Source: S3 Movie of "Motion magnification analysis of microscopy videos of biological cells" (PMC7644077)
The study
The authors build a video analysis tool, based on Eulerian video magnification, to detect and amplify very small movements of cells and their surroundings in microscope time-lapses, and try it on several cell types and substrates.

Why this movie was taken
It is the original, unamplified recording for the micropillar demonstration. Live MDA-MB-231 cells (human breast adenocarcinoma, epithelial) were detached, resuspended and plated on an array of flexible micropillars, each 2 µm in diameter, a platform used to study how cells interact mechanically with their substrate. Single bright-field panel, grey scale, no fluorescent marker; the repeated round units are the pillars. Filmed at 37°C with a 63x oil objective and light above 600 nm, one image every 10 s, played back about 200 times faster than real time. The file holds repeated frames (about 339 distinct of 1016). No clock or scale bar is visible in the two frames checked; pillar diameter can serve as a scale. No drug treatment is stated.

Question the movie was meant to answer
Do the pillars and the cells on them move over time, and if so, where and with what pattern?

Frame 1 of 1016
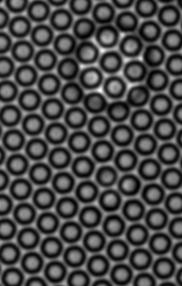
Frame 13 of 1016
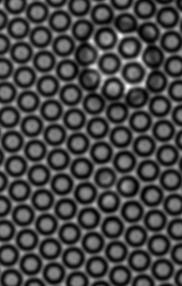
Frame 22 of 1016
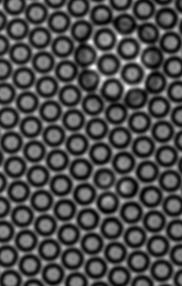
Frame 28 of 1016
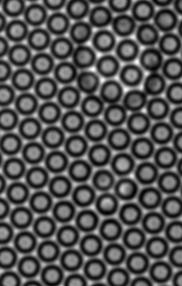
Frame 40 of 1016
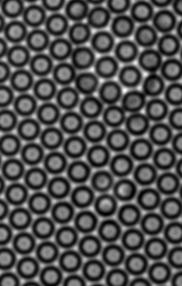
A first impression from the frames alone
The notes' times are probably about three times too long: the movie likely spans about 56 min, not 2.8 h. The background gives about 339 distinct images in 1016 file frames and one image every 10 s. This implies about 339 x 10 s, or 56 min, with each image shown about three times. The notes counted every file frame as 10 s. If the file plays near 60 frames/s, 56 min also matches the stated 200-fold speed-up, but the playback rate is not given. This changes the biology. Edge fluctuations described as several minutes long would last roughly 1.5-3 min, nearer the range known for blebs and cortical contractility. The rear release at frames 488-496 would take about half a minute. Absence of spreading for under an hour after plating is less remarkable than for 2.8 h.

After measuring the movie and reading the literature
Movie really lasts 2.8 hours, not 56 minutes
The suspicion that each picture in this cell movie was shown three times, making all its timings three times too long, is wrong: every picture that could be checked (508 of 508) is different, and the authors' amplified copy shows that each file frame stands for 10 seconds.

What could not be tested comes first: even-numbered frames, container rate and acquisition log were unavailable, and the S7 and S8 plots could not be displayed.

The question is one of clock, and it matters because pillar pulls, edge fluctuations and release events are identified partly by how long they last. The first reader suspected that 1016 file frames hold only 339 images, each shown three times, and so cut every duration to a third.

The pixels do not allow this. Of the 508 frames available, 508 are different, already more than the proposed total. Threefold repetition would also leave a strong rhythm in neighbour differences. The measured rhythm is 0.031, inside the shuffle null of 0.038, while deliberately tripled copies give 0.34-1.08 even with added noise. A standard duplicate remover removes nothing but correctly reduces tripled controls.

The amplified companion, S4, provides a second clock. The authors amplified motion at 0.009 Hz, a period of about 111 s. Dividing S4 power by S3 power shows that band at 11.13 file frames per cycle. Ten seconds per file frame predicts 11.1; images shown three times predict 33, and twice, 22. The peak lies in the same range in 70 of 70 image blocks, and S3 and S4 advance together with slope 1.001 over 89 of 91 matched time points. The far field is amplified too, about 10-fold, so this peak marks the filter, not a cellular rhythm; rough tracking of unamplified features showed no separate peak there.

Measurements against the reading: S4 repeats one block, frames 1-29 being identical to 335-363. This is unexplained, but is not threefold repetition and does not occur in S3. My first S3-S4 match failed late in the movie before a better one succeeded.

The recording therefore spans about 169 min on the authors' clock. In a rough tracking check, one feature near frames 489-499 returns by about 5 pixels over 10 file frames, around 100 s rather than half a minute. The paper agrees: images every 10 s, accelerated 200 times, which is 20 frames/s with distinct frames. The origin of 339 is inference; it equals 1016 divided by three, rounded up.

For biology, fibroblasts show bleb and contraction cycles of about 18-25 s (PMC2581916), so compressing time threefold would not have brought the proposed 1.5-3 min durations to those values. S4 tests the authors' stated clock, not a wall clock. The finding should be dropped.

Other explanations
(1) Threefold repetition, 56 min: for, the background count and an assumed 60 frames/s; against, 508 distinct frames, period-3 contrast within the null, and the S4 band at 11 not 33 file frames; under 0.01. (2) Repeats hidden by compression noise or blending: controls with noise SD 1-3 remain clearly detectable, midpoint residuals flat, and the S4 clock does not depend on noise; under 0.01. (3) Every image shown twice: cannot be hashed without even frames; the S4 band would sit near 22 file frames and does not; about 0.01. (4) The authors' 10 s interval is itself misstated: not testable, because the filter inherits the assumed rate; about 0.02, nothing points to it.

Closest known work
PMC7644077 (source, opened): same movie; states 10 s per frame, agreeing with the measurement and contradicting the finding. PMC2581916 (opened in passages): spreading fibroblasts, with cells also on PDMS pillars; bleb cycles of about 25 s and periodic contractions of about 18-20 s. Different cells and no bearing on this file's clock; even the proposed 1.5-3 min durations would be several times longer than those periods. A search on duplicated frames returned nothing about this movie. Nothing is left as new.

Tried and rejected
Hashing, differences modulo 2-6, tripling controls, midpoint residuals and mpdecimate found no repeats in S3. First S3-S4 alignments failed: short-lag pixel and band correlations were weak because of the 26-frame lag, and the first slow-content match broke down after about kept index 410; a band-limited local search matched 89 of 91. Simple tolerance counting gives 506, 281, 167 images at 3, 4, 5 grey levels, so a loose threshold can undercount. Feature tracking showed no separate 0.09 cycles/frame peak in unamplified displacements; its finder marked 216 points at 13 px spacing, probably gaps as well as pillars, so displacements are approximate. S4 also amplifies the far field about 10-fold: its peak shows where the filter sits, not that cells oscillate at that period. S1 and S2 showed no usable spectral peak, so they do not test a clock.

